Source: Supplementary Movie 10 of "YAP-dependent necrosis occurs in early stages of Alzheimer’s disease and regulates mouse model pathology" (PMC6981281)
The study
The authors follow neurons made from human iPS cells, either normal or genome-edited to carry the Alzheimer's APP mutation KM670/671NL on one or both copies, and test whether treatments, including sphingosine-1-phosphate (S1P), affect the endoplasmic reticulum (ER) and cell survival.

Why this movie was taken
It shows the normal (unedited) neurons after S1P, for comparison with untreated normal neurons and with S1P-treated mutant neurons. Per the methods, 20 nM S1P was added two days after re-seeding, and cells were stained and filmed six days later. Red: ER-Tracker, staining the ER. Green: BTA1, staining intracellular amyloid beta. The grey background appears to be a transmitted-light image. Single panel, ×60 magnification. The methods give one frame per 30 min for 48 h; this file has 33 frames, so the exact span shown is unsure. No clock or scale bar is visible.

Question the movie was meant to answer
In normal neurons given S1P, do the ER, the cell shape or the amyloid beta signal change over time, and do the cells survive?

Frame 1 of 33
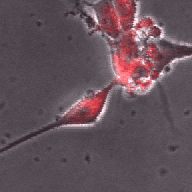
These human iPS-derived neurons carry unedited APP, so the movie provides the normal baseline for S1P. A neuron makes and folds membrane proteins, APP included, in its ER, which also stores calcium and runs from the soma into the neurites. In other work, the KM670/671NL mutation increases β-secretase cleavage of APP and so raises amyloid beta. S1P signals mainly through G-protein-coupled receptors, often promoting survival. The neurons had six days with S1P before filming, so the movie tests whether they stay stable, not their first response.

One spindle-shaped neuron looks healthy: its smooth, tapered soma sends a long, straight neurite outward and a short process to a neighbouring cluster of cell bodies. ER-Tracker fills its cytoplasm around a dimmer area, probably the nucleus, and fades along the neurite, as expected where the ER thins to fine tubules. I see no swollen ER compartment in this cell.

The cluster is mixed. Some somata are elongated and evenly stained, and one broad process tapers away with little ER signal, but rounded, refractile, ER-Tracker-positive bodies crowd one side. These are probably blebbing or dying cells, or their fragments, already present at the start. No distinct BTA1 signal stands out, so intracellular amyloid beta is low or below detection here.

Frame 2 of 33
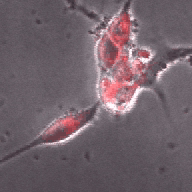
The neurons are motile: while marks on the substrate stay put, the spindle-shaped neuron slides its soma outward along its long neurite and the clustered somata shift toward it and rearrange. Young neurons often move this way, with microtubules and actomyosin carrying the nucleus and surrounding ER into an already extended process; that is probably what happens here. The spindle cell's ER-Tracker signal travels with the soma, leaving its process toward the cluster dimmer, so the ER is repositioned rather than visibly swollen or lost.

In the cluster, two upper somata now show ER around a dimmer oval area, probably the nucleus, a normal layout. Fewer separate rounded bodies remain, and the lower mass looks more compact. This weakens my earlier reading that they were mostly dying cells: some may have been blebs or overlapping live somata, though one refractile body persists and could be a dying cell or fragment. BTA1 signal remains undetectable.

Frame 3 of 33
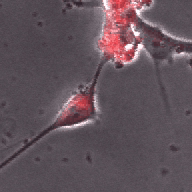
The neurons now reverse direction. The cluster pulls far back from the spindle-shaped neuron, whose soma follows only part of the way, while substrate marks barely shift. The short link between them becomes a long, thin process that leaves the soma at a sharp corner, and the soma itself becomes shorter and broader. This suggests a process under tension, held by adhesion at both ends, with actomyosin contraction in the cluster and its other neurites probably supplying the pull. A fine neurite beneath the cluster keeps its far end in place while its base retreats, as expected of an anchored process.

This weakens my earlier idea of steady migration into the long neurite; back-and-forth movement of coupled cells fits better.

The spindle neuron's ER still fills the soma around a dimmer, probably nuclear area, strongest toward the cluster, without visible swelling. The cluster's ER signal is bright and granular, but its crowded somata overlap and some have left the field, so I cannot judge their ER or survival. BTA1 remains undetectable.

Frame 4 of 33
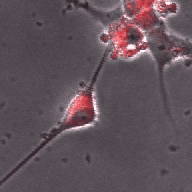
The pull between the spindle-shaped neuron and the cluster continues, but more gently. Their link straightens and lengthens by about a third, with less of a corner where it leaves the soma, while the soma hardly moves. The long outer neurite swings sideways yet stays straight while substrate marks hold still, so it is probably taut and weakly attached along its visible length, anchored mainly further out.

The neuron's nucleus is now clear, with a dark spot that is probably the nucleolus. It sits toward the outer side, with ER-Tracker concentrated between it and the link. The polarised ER and smooth outline give no sign of swelling or death.

The cluster spreads apart, showing one soma with ER around a similar nucleus, so at least this cell looks intact. Rounded ER-positive bodies at the cluster's edges could be blebs or fragments. The bright body beside that nucleus persists, and could be a vacuole or a gap between cells instead of the dying cell I suggested. BTA1 remains undetectable.

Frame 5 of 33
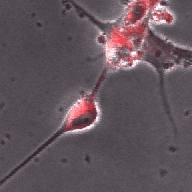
The tension between the spindle-shaped neuron and the cluster now probably eases. The cluster's lower soma bulges toward the neuron along their link, shortening its exposed length by about a third, while the neuron itself moves only slightly outward. The link stays straight instead of buckling, so it is probably being covered or drawn in while still under some tension. A little more ER-Tracker appears in it, perhaps from ER-containing cytoplasm entering, or just from thickening.

The spindle neuron keeps its smooth outline and polarised ER. Its nucleus looks darker and flatter against the outer side, which could reflect compression or rotation; nothing else suggests it is dying.

The cluster soma that looked intact is now harder to judge: its clear nucleus is lost among refractile, granular material, with ER-Tracker concentrated on its upper side. It may have rounded up or slid under a neighbour, or be starting to degenerate. A soma above shows ER around a clear nucleus, and the fine neurite below stays in place. BTA1 remains undetectable.

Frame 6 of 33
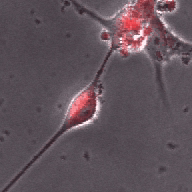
The cluster pulls away again and the spindle-shaped neuron follows part of the way, so their link lengthens and stays straight. Tension has probably returned, consistent with repeated pulling and easing between coupled cells. The spindle neuron's soma narrows into the line of pull, and its nucleus looks rounder with a dark, probably nucleolar spot. Recovery within one frame argues that the earlier dark, flat nucleus was rotated or briefly compressed, not dying. ER-Tracker still fills the soma, while the longer link is dimmer, so its extra signal was temporary.

The fine neurite beneath the cluster appears to shorten by about a third and looks thicker near its base. Its tip probably lost adhesion and retracted, so the anchorage I inferred earlier was only temporary, although a faint end could be out of focus.

The cluster's lower soma remains granular and refractile, with a small ER-positive bulge at its edge. Blebbing or early degeneration is possible, but overlap still prevents a verdict. BTA1 remains undetectable.

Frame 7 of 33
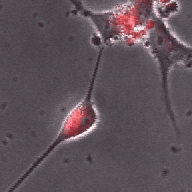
The spindle-shaped neuron now pulls its soma outward along its long neurite, against the cluster. Measured against the substrate marks, the soma moves away while the link lengthens by about a third to a half and stays straight, so this stretch probably comes from the spindle cell's own traction more than from cluster retreat. The link's cluster end also slides sideways, as the cell edge beside it spreads into a broad, thin, ER-poor sheet, so the attachment there is mobile.

The spindle neuron's soma is slightly more compact, but its nucleus and dark spot remain clear. ER-Tracker now concentrates beside the nucleus and toward the long neurite, suggesting repositioned ER without swelling.

The fine neurite below the cluster is long again. It either regrew or its tip was out of focus before, so the retraction I inferred was at most brief.

The rounded body beside the link loses most of its ER-Tracker signal, perhaps as a degrading fragment or through a focus change. The cluster's granular soma remains ambiguous, and BTA1 undetectable.

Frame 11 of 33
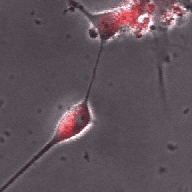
The cell that bears the neurite beneath the cluster is giving up its spread shape. Its broad base first holds ER-Tracker, then flattens, turns granular with ring-like vesicles, and finally leaves only a faint film and a short, fading neurite segment that no longer clearly joins a soma. The soma probably withdrew into the cluster while its process thinned. Degeneration or lifting out of focus could look similar, so I would not call this death.

Beside the link, the ER-poor sheet narrows, then refills with ER-Tracker around a dimmer, possibly nuclear area. This suggests that soma contents moved into it, as in young neurons moving along their processes.

The link lengthens early by about a third, then shortens a little, thins and ends slightly bent, so its tension probably eases. The spindle neuron keeps its place, outline and nucleus, but its ER becomes more polarised: ER-Tracker in the half toward the long neurite rises from about equal to nearly twice that in the half toward the cluster. This favours repositioning of the ER around the nucleus, or rotation of the two together, with no swelling. The rounded body regained its ER-Tracker signal before losing it again, so my suggestion that it was degrading is unsupported. BTA1 remains undetectable.

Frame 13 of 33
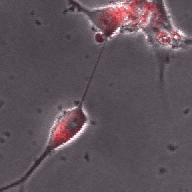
The spindle-shaped neuron resumes its outward movement, probably by pulling along the long neurite. Its soma advances relative to the substrate marks, while the link to the cluster straightens, lengthens slightly and thins, so tension has probably returned. The long neurite swings sideways, then bends sharply at a point bearing a faint side process. A branch or new adhesion there may redirect the pull, since both arms stay straight. The soma remains smooth, with a clear nucleus and polarised ER without evident swelling.

At the far side of the cluster, the granular cell moves down and spreads, showing a process toward its outer side. The lower neurite again meets a spreading base, so I was wrong to suggest lasting withdrawal. This activity argues against the cell being dead, but ER-Tracker surrounds small refractile centres in it, possibly vacuoles or dilated ER, so stress remains possible. The rounded body beside the link regains ER-Tracker signal. BTA1 remains undetectable.

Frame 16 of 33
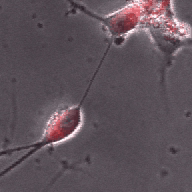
The spindle-shaped neuron is now held by two outer processes. Its bent outer neurite first straightens, then two taut arms diverge right at the soma. The lower arm continues the old neurite's line. The upper arm is new, and two origins are possible: a faint, branched, growth-cone-like process reaches beside the soma from the same side just before the fork appears and then withdraws, so its shaft may have attached to the soma, or arms that ran bundled may have unzipped, since the soma has not reached the old bend. Another tip enters the field below, so outgrowth continues around this neuron. Its soma is shorter, with slightly more granules along one edge, but the nucleus and ER-Tracker layout persist without clear swelling.

In the cluster, the soma beside the link compacts around a dim nucleus, supporting my idea that a cell body moved in there. The rounded body shifts across the link and again loses ER-Tracker signal.

The granular cell draws outward, exposing a thin, ER-poor base to the lower neurite. They may be separate cells, so the neurite's activity is weaker evidence than I implied that the granular cell is alive. BTA1 remains undetectable.

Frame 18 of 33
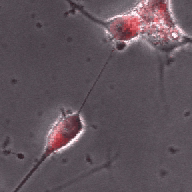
The spindle-shaped neuron gives up one of its two outer processes and realigns along the other. The upper arm first thins to a faint beaded strand, then separates from the soma, leaving a short fragment between two dark spots on the substrate. It probably detached and retracted or broke, though some could have zipped back into its neighbour. The remaining process swings toward the line of the link and the soma advances along it, as expected when the sideways pull is lost. ER-Tracker concentrates ahead of the nucleus, the edge granules become fewer, and no swelling appears. The cluster end of the link follows, so the link thins with little change in length.

Below, the branched growth-cone-like tip advances steadily past the soma, with no detectable ER-Tracker.

In the cluster, granular, ER-positive material spreads over the ER-poor base, and a rounded refractile body stands out at its outer edge. Stress or fragmentation there remains possible, but the soma beside the link keeps a clear nucleus. BTA1 remains undetectable.

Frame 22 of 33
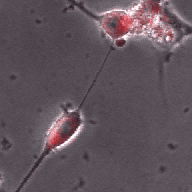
The spindle-shaped neuron makes one last small advance, then holds its place against the substrate marks with its link almost unchanged in length, so the pulls on either side are probably near balance. The remnant of its lost upper arm collapses into a single clump that stays on the substrate, favouring detachment or breakage over zipping into the neighbouring process. Its ER-Tracker stays polarised ahead of a clear nucleus, without visible swelling. Below it, the growth-cone-like process withdraws out of view within two frames, so that advance was exploratory; a tip shows again at the edge of view at the end. Near the outer neurite, a refractile, ER-Tracker-positive body edges into view, perhaps another rounded cell or a fragment.

In the cluster, the soma beside the link shifts away from the granular cell along its upper process. It keeps a distinct nucleus, with ER-Tracker concentrated on the trailing side. The granular cell extends, pulls back, spreads and rounds again, while the thin base stays beneath it, supporting two overlapping cells. Its refractile bodies and patchy ER-Tracker persist, so it is probably stressed, but movement alone cannot show whether it is viable. The rounded body regains ER-Tracker signal; BTA1 remains undetectable.

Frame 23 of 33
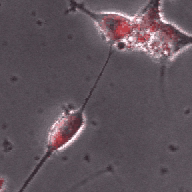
The cluster's cells flatten together and spread downward while the spindle-shaped neuron stays almost in place, so this movement is probably driven by the cluster's own adhesion and contractility. The soma beside the link loses its rounded outline and merges visually with its granular neighbour, keeping a dim nucleus with ER-Tracker concentrated on the neighbour's side. ER-Tracker also extends toward the outer process, so some cytoplasm or an overlapping soma probably moved there.

The granular cell's refractile bodies move down with it, toward the lower neurite. Its vacuole-like texture persists, so spreading has not resolved the possible stress. The rounded body shrinks and again loses ER-Tracker signal; repeated loss and return still suggests a focus effect or a bleb more than steady degradation.

Below, a process with a growth-cone-like tip reaches well into the field within one frame, without detectable ER-Tracker, so exploration resumes after the earlier withdrawal. The link bends slightly at little change in length, consistent with modest easing of tension. The spindle neuron shows no ER swelling, and BTA1 remains undetectable.

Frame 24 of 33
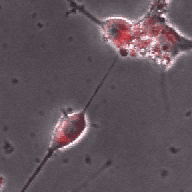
The cluster keeps moving toward the spindle-shaped neuron, carrying the near end of their link with it, and the spindle neuron gives a little ground toward the cluster. The link shortens by roughly a tenth to a seventh yet stays straight, and the spindle soma becomes shorter and broader. With both ends closing in, tension has probably eased further. Its nucleus and polarised ER remain, without clear swelling.

The soma beside the link rounds up again around a clear nucleus and retreats along its outer process, whose branch stays in place and acts as an anchor. The apparent merging I described before was therefore overlap or flattening, not loss of the cell's identity. ER-Tracker stays concentrated toward its granular neighbour.

That neighbour spreads over the base of the lower neurite, and granular, ER-positive material now enters the upper process, probably cytoplasm or an overlapping cell moving in. Its refractile, patchy texture persists, so stress remains possible.

The exploring process below straightens and its tip edges nearer the spindle soma. BTA1 remains undetectable.

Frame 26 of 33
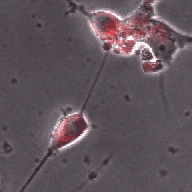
The granular cell rounds up and breaks its outline into lobes, the strongest sign so far that it may be degenerating. It first gathers into a stubby column, then two rounded, ER-Tracker-positive bodies stand below a bright, steep edge, nearly separate from the granular material beside the link soma. Actomyosin contraction and blebbing, perhaps early apoptotic fragmentation, could do this, but reversible retraction is possible and a hidden bridge may remain. Its withdrawal again bares the ER-poor base and lower neurite, supporting two overlapping cells.

The soma beside the link keeps migrating along its outer process with a clear nucleus and trailing ER, so any damage is not shared by its neighbour. The link pivots with it at nearly constant length. The spindle neuron stays put, its ER-Tracker slightly more evenly distributed and without swelling.

The exploring process advances and splays into a fine, branched growth cone, then retracts within a frame, leaving a dark clump along its path, perhaps a varicosity or debris. BTA1 remains undetectable.

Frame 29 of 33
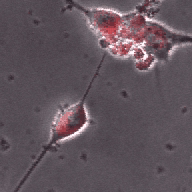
The spindle-shaped neuron now gives ground toward the cluster, mostly early, then holds, while the soma beside their link reverses away from its outer process toward its granular neighbour. The outer branch stays fixed, so this is real cell movement. The link shortens by about an eighth but remains straight, probably because the neuron's outward pull weakened and contraction or elasticity drew the soma in. Its nucleus and polarised ER persist without clear swelling.

The granular cell's two lobes move back against the main mass, and the lower one curves into a crescent. They retain ER-Tracker signal and do not visibly divide further, so a bridge probably remains; this weakens my fragmentation reading without excluding degeneration. Beside them, the ER-poor base regains ER-Tracker around a dimmer, possibly nuclear area, further supporting a separate cell.

The upper process abruptly becomes granular and clumped above a rounded ER-positive body, suggesting local retraction or collapse. Below, the dark clump vanishes along with the exploring process, favouring a varicosity over fixed debris. BTA1 remains undetectable.

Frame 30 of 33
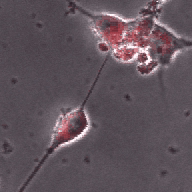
The cells mostly hold position, and the spindle-shaped neuron makes a small outward advance. Against the substrate marks, its soma edges along the long neurite while the link's cluster end stays put, so the link lengthens slightly and remains straight; tension has probably risen a little through the neuron's own traction. Its nucleus stands out more clearly with ER-Tracker ahead of it, and no swelling appears.

In the cluster, the granular cell's lower lobe opens from a crescent into a flatter cup, while both lobes keep their place and ER-Tracker signal. They neither detach nor re-spread, which suggests a persistent abnormal shape, not rapid apoptotic break-up, though degeneration is still possible. The ER-positive body below the collapsed upper process stretches up toward it, so contents may be moving back in; collapse may have been partial.

The soma beside the link is stable. The rounded body regains ER-Tracker signal yet again, consistent with a bleb or focus change. BTA1 remains undetectable.

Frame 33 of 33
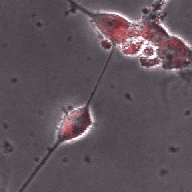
The cell above the lower neurite moves its soma into its outward process, filling the formerly thin, ER-poor base. ER-Tracker spreads progressively through it around a paler area with a dark spot, probably nucleus and nucleolus, so this is a separate, motile cell. The lower neurite bends, then fades as its junction with the soma becomes unclear; it may be losing tension or detaching.

The cluster's end of the link shifts away and the spindle neuron is drawn after it, mostly in the last frame, exposing a dark spot on the long neurite. The link lengthens slightly and stays straight, consistent with renewed pull. The spindle neuron's nucleus is less distinct, but its ER stays polarised without swelling.

The granular cell's lobes persist with ER-Tracker signal, the lower one flattening, so its viability remains unresolved. Overall, the spindle and link-soma neurons appear to survive through constant movement, and BTA1 never becomes detectable. This fits a stable normal baseline, but without untreated cells here it cannot show an effect of S1P.

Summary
These neurons behave as motile, mechanically coupled cells: adhesions probably hold their processes taut while contractility moves the somata and the ER with them. Times assume 30 min per frame (about 16 h in total), which is uncertain.

Over the first 3 h (frames 1–7), the cluster and the spindle-shaped neuron repeatedly pull and ease, and their short connection becomes a long, thin link. Between about 2.5 and 5.5 h (frames 6–12), the spindle neuron's ER shifts from the cluster side of its soma to the outer side, where it stays. Around 7.5–8.5 h (frames 16–18), this neuron is held by two outer processes, loses one and realigns along the other. From about 7.5 to 12.5 h (frames 16–26), an exploring process below repeatedly advances and withdraws. The soma beside the link shifts back and forth along its outer process. At about 12–12.5 h (frames 25–26), the granular cell forms rounded lobes that persist. By 16 h (frame 33), another soma has moved into the formerly ER-poor base, and the spindle neuron and link soma remain intact.

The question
The movie answers partly. Shape and ER position change continually, but the spindle neuron shows no clear ER swelling and looks alive throughout (frames 1, 5, 16, 24, 33). The link soma keeps its nucleus and ER (frames 16, 24, 33). In the paper's untreated homozygous mutant movie (Supplementary Movie 9), a pale balloon bulges from a soma while its neurite fades; nothing like it appears here. ER-Tracker dims by about a third over the stained cells, and by about half in the spindle soma. Untreated normal neurons (Supplementary Movie 7) also dim by about a third, so bleaching or dye loss is more likely than an S1P effect. BTA1 never becomes detectable, nor does it in the untreated normal neurons, whereas the mutant neurons show it plainly. Amyloid beta is therefore low or below the display threshold, which may differ between movies. Survival of the granular, lobed cell is unresolved (frames 26–33), and other cluster cells leave the field or overlap; untreated normal neurons also have rounded, refractile bodies, so these are not specific to S1P. One field per condition cannot show whether S1P caused or prevented a change.

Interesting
1. The spindle neuron and cluster seem to move one another through a tensed link (frames 3–7, 26–33). This could be how contacts steer soma position; in other migrating neurons, tension along the leading process pulls the soma and neighbours can add external force [PMC7490296]. I am fairly sure of the coupled movement, less sure of the force source. Cutting the link by laser and measuring recoil, with and without blebbistatin, would test it.

2. In the spindle neuron, ER-Tracker in the outer half of the soma is about half that in the cluster half in frame 1, passes it around frame 7 and is roughly 1.4 to 2.3 times it from frame 8 on, apart from a brief dip to 1.2 in frame 9. This could be a lasting polarity switch, and it begins as the soma pulls outward (frames 6–7). It is not needed for outward movement, because the largest outward step (frames 1–2) came while the ER lay toward the cluster. I am confident of the shift; rotation of the nucleus or focus could contribute. Confocal imaging of a genetically encoded ER marker with centrosome and nuclear labels would test this.

3. One outer process collapses soon after a fork appears, leaving a clump on the substrate, and the soma then aligns with the survivor (frames 16–22). Processes might compete through adhesion and tension. I am confident of the loss but unsure of its cause, or whether both arms belong to this neuron: an exploring process reached the soma just before the fork (frame 15). Sparse membrane labelling, patterned adhesion and selective severing would test it.

